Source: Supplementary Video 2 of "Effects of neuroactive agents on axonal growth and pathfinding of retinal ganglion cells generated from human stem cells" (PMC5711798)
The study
The authors make retinal ganglion cells (RGCs) with long axons from human embryonic and induced pluripotent stem cells (hiPSCs), and use the cultures to test how added factors (NGF, SEMA3A, SLIT1) act on the axons. The RGCs arise in optic vesicles attached to the dish, from which axons grow out.

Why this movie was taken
It is the live view of axons exposed to a local source of SLIT1, an axon guidance protein. A piece of hydrogel soaked with SLIT1 (5 µg/ml in Matrigel) was placed in front of the attached optic vesicle on culture day 29. The legend says the axons are from hiPSC-derived RGCs; the main text mentions both cell sources. Single panel, transmitted light on an inverted microscope in a stage-top incubator; no fluorescent marker is described. Filmed over 18 h; frame interval and scale are not given, and no clock or labels are seen in the frames checked. The paper does not identify the dark curved edge at the bottom.

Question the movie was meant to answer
How do individual RGC axons grow over time when SLIT1 is released from a hydrogel in front of them?

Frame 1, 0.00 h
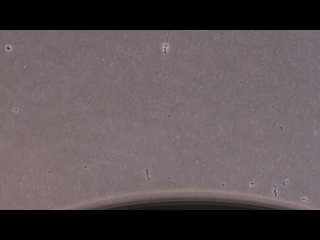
Retinal ganglion cells send the eye's output to the brain through long axons, each steered by a growth cone, a motile tip where actin-rich protrusions explore the substrate while microtubules extend behind to consolidate the shaft. Here human stem-cell-derived RGCs sit in an attached optic vesicle, and their axons advance over the dish toward Matrigel loaded with SLIT1. In other systems, secreted SLITs bind ROBO receptors on growth cones and locally shift the cytoskeleton toward collapse or turning, so RGC axons are usually repelled. The experiment asks whether these human axons slow, stall, turn or keep growing as SLIT1 spreads from the gel; the gradient itself is invisible here.

At the start, the territory is almost free of axons. One thin process enters at the edge of the field opposite the dark curved boundary and ends in a thick, irregular, phase-bright-rimmed structure, probably a leading growth cone, although a small cell or debris on the axon could look similar. Its orientation suggests that the vesicle lies beyond that edge. The curved boundary is probably the gel, but the paper does not identify it. Short dark bodies near it have no visible shafts, so I cannot call them axons. A single frame cannot yet show growth or any response to SLIT1.

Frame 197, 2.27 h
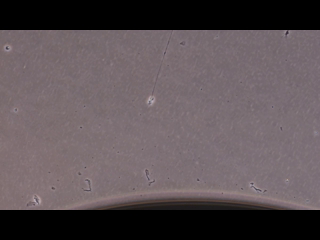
The axon is extending steadily across the dish toward the presumed SLIT1 gel, with no sign yet of repulsion. Its tip has crossed more than a third of the starting gap in 2.27 h, by similar steps throughout, without stalling, retracting or turning back. The shaft lengthens directly behind the advancing tip, which strengthens the growth-cone reading, although a migrating cell with a trailing process remains possible. Probably actin pulls on substrate adhesions at the tip while microtubules fill in behind; the straight, unbranched shaft is consistent with tension along it.

A small swelling enters along the shaft at about 1 h and follows the tip at roughly two-thirds of its pace, and a fainter one trails it from about 2 h. In chick sensory neurons the shaft's microtubules and organelles move forward in bulk as the axon grows (PMC5544698), so these swellings may simply mark a shaft being drawn forward; slowly travelling varicosities are the alternative.

SLIT1 may still be too dilute here, or this axon may respond weakly; the movie cannot separate these. The dark bodies near the gel shift and rearrange without shafts, so they are probably loose debris.

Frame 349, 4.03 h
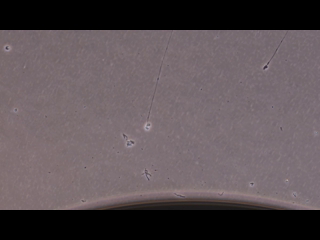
The leading axon has slowed sharply, while a second axon enters and grows at a steady pace. After advancing evenly until about 3.15 h, the first growth cone drops to roughly a fifth of its earlier speed, still creeping toward the presumed gel without retracting or turning. The straight shaft suggests tension is maintained, so protrusion or substrate traction has probably weakened rather than collapsed.

The second axon, whose tip was just visible at the far edge at 2.27 h, extends diagonally toward the gel. Its unchanged pace makes a field-wide disturbance unlikely. Its greater distance from the gel fits SLIT1 slowing the leader first, but this axon's own pausing could explain it too.

Three swellings now sit on the leader's shaft, and all slow when its tip slows, keeping nearly constant distances from one another and from the tip. That favours marks on a shaft drawn forward as a whole over independently travelling cargo. On the second axon, by contrast, swellings run along the shaft faster than the tip grows and catch up with it, as moving cargo or travelling varicosities would. Drifting clumps show no attached shafts, but one passes within about a body's width of the leader's growth cone just before 4 h.

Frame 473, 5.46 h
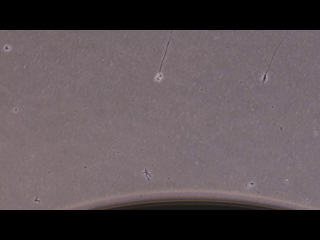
The leading axon has retracted, losing about half its visible length. A slow slip begins just after 4.03 h and becomes a recoil between about 4.13 and 4.27 h, more than ten times faster than it had grown. It shortens along its own path, and its main swelling is carried back about two-thirds as far as the tip. The shaft therefore slid and shortened as a whole rather than dissolving from its end, which suggests the tip lost adhesion and the tensed shaft recoiled, probably helped by actomyosin contraction. The earlier slowdown now looks like a prelude to failing traction. Afterwards the tip creeps forward and is slipping back again by 5.46 h, so it has not resumed sustained growth.

The second axon does not retract, but it slows to roughly a quarter of its earlier pace, starting just as the leader recoils. Its growth cone elongates, and its curved shaft shows it steering more directly toward the presumed gel, opposite to simple repulsion.

SLIT1-driven collapse fits the leader's retraction, but so does spontaneous detachment. A mechanical knock is also a serious possibility, because a clump swept close past this growth cone only minutes before the slip began. Since both axons have now slowed, a shared disturbance is harder to exclude than I suggested at 4.03 h.

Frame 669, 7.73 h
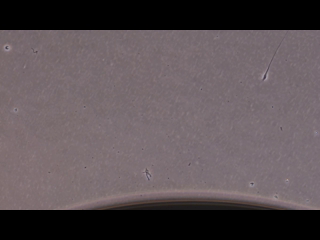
The leading axon has lost its hold on this territory, while its neighbour stalls but stays attached. The leader completes a quick slip by 5.55 h and slips again at about 6.5 h, regaining a little ground after each. From about 7.05 h it retracts fast: by 7.35 h only a bright body, probably its tip, remains at the vesicle-side edge, and by 7.73 h it is out of view. A faint thread lies ahead of the tip before this last withdrawal, probably a thin process or retraction fibre still gripping the dish. No clump lies against the tip during these slips, so knocks are a poor explanation for them. Adhesion probably forms and fails repeatedly against shaft tension, until actomyosin contraction and microtubule loss win. Disappearance from view does not show that the axon degenerated.

The second axon grows until about 5.6 h, then slips back, regains under half of the loss by 6.59 h, and is nearly back at its starting point by 7.73 h, with almost no net growth. Its slip starts slowly before a clump crosses its shaft at about 5.8 h and then speeds up, so a knock may have worsened it but did not begin it. Swellings keep running down its shaft to the tip, so supply along the axon continues.

SLIT1 reaching both growth cones could explain these failures. Yet the two tips began this interval at similar depths and fared differently, so individual adhesion or responsiveness probably matters too.

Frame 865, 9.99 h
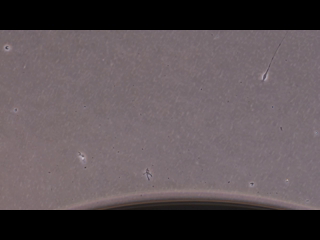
The surviving axon is held in a stall: its growth cone stays attached but makes essentially no net progress toward the presumed gel over more than two hours. Its tip eases back slightly by 8.48 h, stays there until about 9.1 h, regains the lost ground by 9.4 h and then wavers, movements small beside the earlier retractions. The shaft remains taut and nearly straight, so adhesion probably still balances shaft tension while protrusion is too weak, or too poorly coupled to the substrate, for microtubules to consolidate new length.

Transport along the shaft has not stopped with the tip. A swelling enters from the vesicle side at about 7.9 h and reaches the growth cone by about 9.4 h, at a pace close to the axon's earlier growth. The stall is therefore unlikely to come from a general failure of delivery along the axon, and points instead to the growth cone.

A sustained pause without full collapse or turning fits partial SLIT1 inhibition, but also a spontaneous pause or poor local adhesion; without a control gel, the movie cannot separate them. The former leader does not re-enter, and no new axon appears, so recovery is not evident. Clumps crossing the empty territory have no shafts and pass well away from this axon, so contact with them is unlikely to explain its continued stall.

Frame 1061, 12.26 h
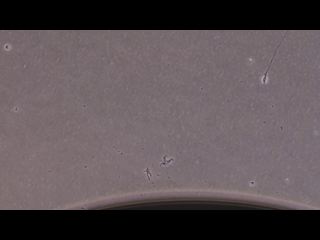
The surviving axon briefly breaks its stall and then loses most of the gain. By 10.38 h its growth cone has stepped toward the presumed gel, and it creeps on until about 11.85 h. From 11.13 h a thin process reaches ahead of the bright body, persisting and lengthening slightly, so the tip can still protrude and the stall is not a permanent shutdown. By 12.26 h that process is gone, the body has slipped back with only a small net advance, and the shaft, slightly bent near the tip during the advance, is straighter. A swelling on the shaft moves back too.

Probably an actin-rich leading process explored forward but gripped too weakly, or was not invaded by microtubules, so shaft tension drew the tip back. Unlike the former leader's recoil, the withdrawal is gradual, taking more than twenty minutes, which suggests grip yielding little by little rather than letting go at once.

Advance straight toward the source, then withdrawal, fits SLIT1 limiting consolidation rather than steering the axon away, but spontaneous growth-cone cycling or poor adhesion would look the same. A loose particle near the shaft at 12.26 h arrives when most of the retreat is done, so a knock from it does not explain the withdrawal.

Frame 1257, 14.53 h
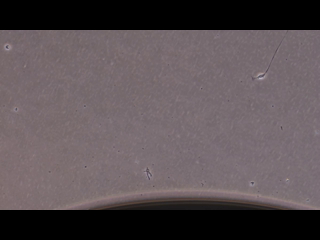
The surviving axon is turning: its growth cone has stopped pointing toward the presumed gel and now probes along a path closer to parallel with the gel's edge. The tip keeps slipping back until about 12.45 h, rounding up and losing the last of its earlier advance; its body then swings sideways by 12.85 h and holds its place. A thin process emerges from that side by 13.78 h and lengthens, fastest by 14.53 h, when it ends in a small splayed tip and the shaft bends behind it.

Probably the forward protrusions failed while actin assembly and adhesion persisted on one flank, and the new grip is pulling the tip sideways. Whether microtubules will consolidate this branch is not yet clear.

This weakens my 12.26 h view that SLIT1 limits consolidation without steering. Partial collapse followed by turning fits repulsion, yet the axon does not reverse, and spontaneous reorientation after a stall would look alike. The large clump drifts along the gel, far from the axon, so it did not deflect the tip.

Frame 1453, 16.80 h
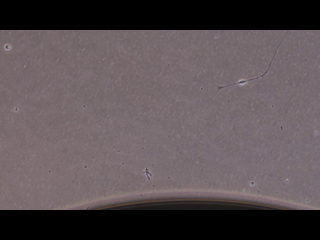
The surviving axon has committed to its turn and resumed sustained growth. Its splayed tip barely moves at first, then advances from about 15.28 h to 16.80 h without a slip, so the sideways process is being consolidated into shaft, probably by microtubule invasion. The bright body follows at roughly half the tip's pace, leaving a thin shaft behind it. I called that body the growth cone earlier, but the splayed tip now fits better; the body may be a travelling varicosity, or the cell body if this is a migrating cell.

Behind it, the shaft keeps a sharp, stationary bend where the axon had stalled. A taut shaft would otherwise cut that corner, so it is probably anchored there by adhesion.

The new path runs mostly along the presumed gel edge yet still slightly nearer to it. SLIT1 may have blocked direct approach, but the axon is not fleeing the source, and spontaneous reorientation with renewed grip remains possible.

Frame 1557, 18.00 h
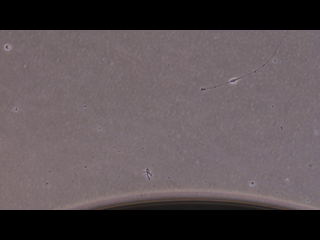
The surviving axon ends the movie still growing along its new path, while its shaft lets go of the corner. The tip advances without a slip, a little more slowly than before, changing from splayed to narrower and more compact, though by 18.00 h it has reached a speck on the dish that may thicken its outline. The bend softens only slightly until about 17.85 h; then, within the last ten minutes, it swings out into a smooth curve. This supports my view that the bend was an adhesion holding a taut shaft, which probably detached suddenly under tension from the growth cone.

The bright body hardly moves until about 17.40 h, then travels forward while the corner is still held, and continues as the corner opens. Its movement therefore does not depend on the release, so it may be moving by itself or sliding with the shaft past the bend.

Corner-cutting supplies some of the tip's late advance, but the visible axon also lengthens, so shaft is being added or drawn in from the vesicle side. The tip still runs mainly along the presumed gel, drifting slightly closer. Overall, the two axons show retraction, stalling and turning, compatible with SLIT1 inhibition, but without a control gel they do not prove it.

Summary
Human RGC axons grow when actin-driven protrusion grips the substrate and microtubules consolidate new shaft. In other systems, SLIT binding to ROBO receptors weakens or redirects this process. The first axon grew steadily toward the presumed gel until about 3.15 h, then slowed. It recoiled abruptly between about 4.13 and 4.27 h, slipped and regripped, and withdrew from view by 7.73 h. It recoiled along its own path and a swelling on the shaft was carried back with it, which suggests lost adhesion under tension, probably with actomyosin contraction.

A second axon also grew toward the gel, slowed from about 4.1 h, slipped back at about 5.6–6.0 h and then stalled for hours, still attached. A forward probe at 11.13–11.88 h failed by 12.26 h. From 13.78 h a sideways process emerged, and from about 15.28 h to 18.00 h it extended mostly along the gel, probably as microtubules consolidated it. The former stall point held as a sharp bend until about 17.85 h, then released quickly into a smooth curve. Whether either bright body is a growth cone, varicosity or migrating cell remains uncertain.

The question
The movie answers this partly. It shows clearly how these two axons behaved: steady approach of the first (0–3.15 h), its recoil and withdrawal (4.03–7.73 h), and slowing, stalling, then turning and renewed growth of the other (4.1–18.00 h). The 4.03, 9.99, 14.53 and 18.00 h frames show the main states.

The authors' legend describes the axons as repelled by SLIT1, but the movie alone does not show that SLIT1 caused these changes. Inhibition fits the failed approach and the turn, but neither axon visibly steered away while first growing, and the survivor ended slightly nearer the presumed gel than where it had stalled. A drifting clump passed close to the leader's tip minutes before its first recoil, though its later slips had no such contact. Spontaneous pausing, poor adhesion or a shared disturbance could look alike. Two axons, no control gel, an invisible gradient and an unidentified gel edge limit the answer.

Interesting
First, the survivor resumed growth nearer the presumed gel than its stall site. Its growth cone may have desensitised to SLIT1, or the gradient may have flattened or declined. The recovery is clear; the cause is a guess. Fluorescent SLIT1, ROBO blockade, surface-ROBO imaging and a fresh gel could test this.

Second, the two axons slowed within about an hour of each other, although the leader was much closer to the gel, and the second slowed just as the leader recoiled. A fixed distance threshold therefore seems unlikely; spreading SLIT1, differing sensitivity or a shared disturbance could explain it. Confidence is low with two axons. Many axons tracked at several gel distances, with SLIT1-free gels, would separate these.

Third, swellings behaved differently on the two shafts. On the leader they slowed with the tip and recoiled with it, as if fixed in a shaft moving as a whole; on the survivor they ran to the growth cone even during its stall, so delivery along the axon continued while growth did not. The survivor's shaft also stayed pinned at the turn before releasing suddenly. Organelle, tubulin and adhesion imaging, laser release of tension, and nuclear labelling of the bright bodies could test these readings.

